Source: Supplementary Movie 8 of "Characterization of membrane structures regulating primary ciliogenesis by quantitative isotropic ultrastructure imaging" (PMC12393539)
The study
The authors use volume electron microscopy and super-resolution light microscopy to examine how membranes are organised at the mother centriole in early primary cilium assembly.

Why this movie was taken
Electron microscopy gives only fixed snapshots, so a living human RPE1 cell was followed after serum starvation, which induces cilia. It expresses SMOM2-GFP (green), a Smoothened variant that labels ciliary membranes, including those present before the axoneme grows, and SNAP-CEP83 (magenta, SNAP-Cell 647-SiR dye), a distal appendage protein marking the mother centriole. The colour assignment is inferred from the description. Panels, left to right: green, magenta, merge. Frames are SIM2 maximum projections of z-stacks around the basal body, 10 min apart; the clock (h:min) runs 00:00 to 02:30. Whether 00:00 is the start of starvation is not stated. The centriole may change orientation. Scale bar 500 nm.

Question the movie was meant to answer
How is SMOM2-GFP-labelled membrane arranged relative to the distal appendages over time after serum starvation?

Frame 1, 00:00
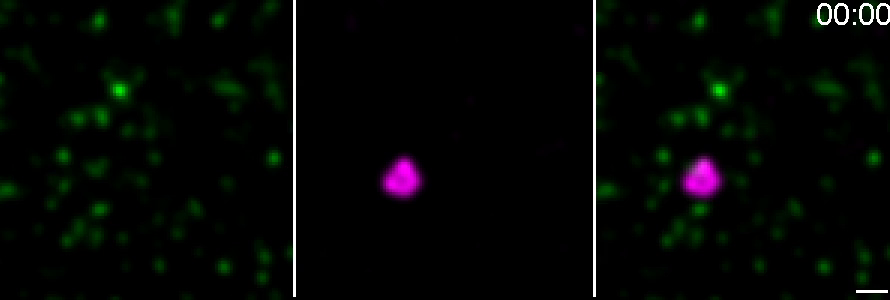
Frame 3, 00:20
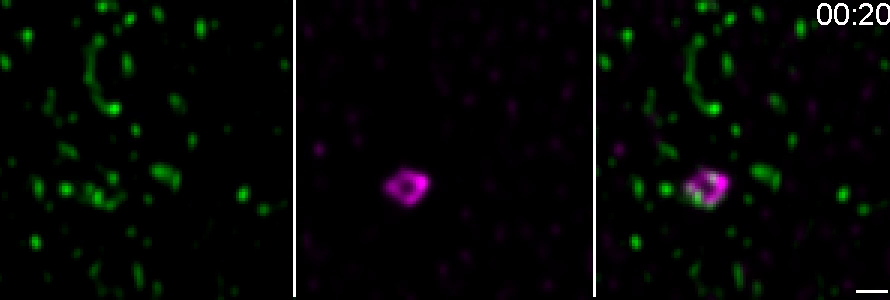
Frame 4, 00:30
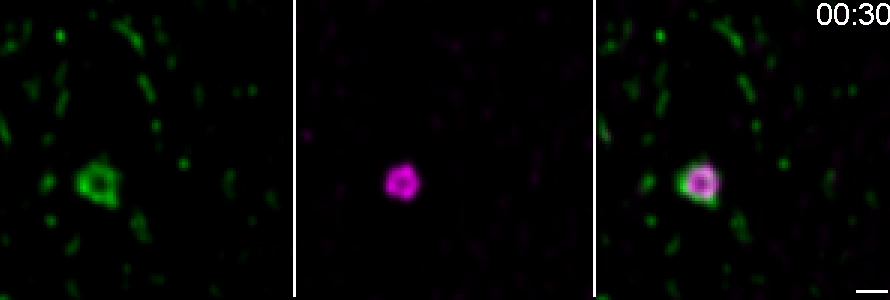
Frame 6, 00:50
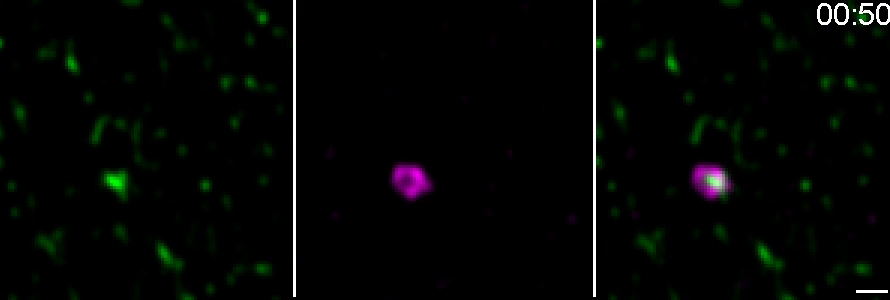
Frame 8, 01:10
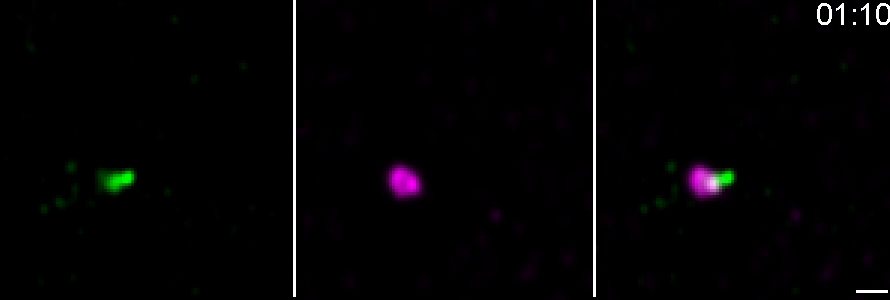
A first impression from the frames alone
Brief open SMOM2 ring outside CEP83 contracts into an off-centre compact body before any sheath is seen. Frames: patches and an arc at 00:20 become an almost closed ring with a dim centre, wider than CEP83, at 00:30. By 00:40 the signal is mostly one bright spot with dim remnants, by 00:50 a wedge on one flank, and by 01:00 a round spot. CEP83 is still an open ring at 00:50, so tilt alone does not explain the loss. Knowledge: the usual scheme goes from docked vesicles to a ciliary vesicle cap, and the study's electron microscopy reports C-shaped and toroidal vesicles. Inference: this could be a live view of a short-lived toroid that closes or condenses within about 10 min, giving a possible order to the fixed snapshots. It could also be a cap whose rim looks bright end-on, followed by partial membrane loss.

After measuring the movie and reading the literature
Membrane ring precedes compact bud on new cilium
In one living human cell, membrane gathering at the base of a future cilium looks like an open ring in one picture and a compact spot ten minutes later, a sequence the authors already show, trace and interpret.

What cannot be tested comes first. Saying that one toroid contracts into a spot needs frames faster than 10 minutes, raw z-stacks and electron microscopy of a ring-stage live cell. None is available, and the authors' second live cell speaks against an uninterrupted contraction: a patchy frame falls between its ring-like and spot stages.

What is seen is real, in one cell and one frame. Before a cilium grows, vesicles dock on the distal appendages of the mother centriole. At 00:20 the green membrane signal is patchy. At 00:30 it occupies 12 of 12 sectors round the centriole; 0 of 150 random positions match it. It encloses the only hole larger than one pixel in 16 frames, about 170 nm across, and its rim lies outside CEP83 (225 against 165 nm). The ring is uneven: weak on the right, and no longer closed above threshold 100. Ten minutes later the hole is gone, the rim has dropped from 96 to 21 grey levels against steady background puncta, and the signal is compact. A bud follows at 01:10, a cilium at 01:20.

Tilt alone does not explain this. The centriole does tilt after 00:30, but CEP83 stays open at 00:50, and foreshortening the ring to the later tilts leaves a 43-54 pixel hole that the movie lacks. The off-centre position holds in 2 of 3 frames; at 00:50 the peak is 11 nm from centre. It points to the side where the cilium later emerges, so part is probably projection, though the tilt axis fits poorly. The two-fold drop in projected signal is not evidence of membrane loss, because projections are maximal and scaling seems to vary.

The ring may be a C-shaped vesicle with a blurred or vesicle-filled gap (0.5) rather than one toroid (0.35). The spot may be new SMOM2 entering ciliary membrane, which the published version raises.

The finding is the paper's own. Fig. 4d traces this ring and the later compact bodies in the same cell; the text describes the order and offers the toroid with the same caveat. Supplementary Fig. 4 adds a second live cell, Supplementary Fig. 8c a fixed SMO ring outside CEP164, and electron microscopy shows toroids. RAB8-depleted cells show ciliary vesicles but no toroid in 7 cells. Only the measurements, and a weak lopsided intermediate, are additional.

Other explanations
1. C-shaped vesicle with its gap blurred shut, or filled by undocked or unfused vesicles: 0.5. For: weak right side and contour opening at 105; patches at 00:20; EM gaps of 47-129 degrees in starved cells and down to 10 degrees after RAB8 depletion; the authors allow it. Against: contour closed at 40-100.
2. Dome or cap with a bright rim: 0.15. For: centre/rim 0.44; EM shows ciliary vesicles that are ring-shaped in lower planes and closed above (Fig. 7d, e); X-axis view at 30 min unresolved. Against: an open hole in a maximum projection.
3. Spot is new SMOM2 entering ciliary membrane rather than condensed ring: 0.4, compatible with any ring identity. For: published text notes stronger SMOM2 in ciliary membrane and possible axoneme growth. Display scaling hiding a persisting ring is disfavoured: rim drops 96 to 21 with background puncta 91 to 94.
4. Tilt alone: 0.05. Against: CEP83 open at 00:50 and the foreshortening test.
5. Noise or reconstruction artefact: 0.03. Against: only hole of its size in 16 frames, centred on the centriole.
Shares overlap, since 1-2 concern the ring and 3-4 the spot.

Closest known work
PMC12393539 (opened): the source; same cell, ring, order and toroid interpretation.
PMC13408954 (opened, passages): its published version (Nat Commun 2026); same account, plus SMOM2 centring within the CEP83 ring, possibly with axoneme growth.
Left as new against these: only measurements of one cell and a lopsided body in 2 of 3 frames where they say central.
PMC6347608 (opened, passages): SMOM2-GFP preciliary accumulation and live SMO/EHD1 imaging in RPE1; no toroid in passages returned.
PMC13189621 (opened, passages): live Elyra 7 imaging of EXOC6A vesicles fusing with ciliary vesicles; no ring stage in passages returned.
PMC11984960, PMC11984956, PMC5964178: not opened, abstract openings only.

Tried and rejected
Panel misregistration. Chance ring in background. Tilt alone. Ring hidden by scaling. Came out against the reading: contour opens above threshold 100; peak nearly central at 00:50 and tilt axis not aligned with offset; patchy frame between ring and spot in the second cell. Membrane loss cannot be measured from these projections. First script returned nothing and was rerun. EM movie cannot test timing.

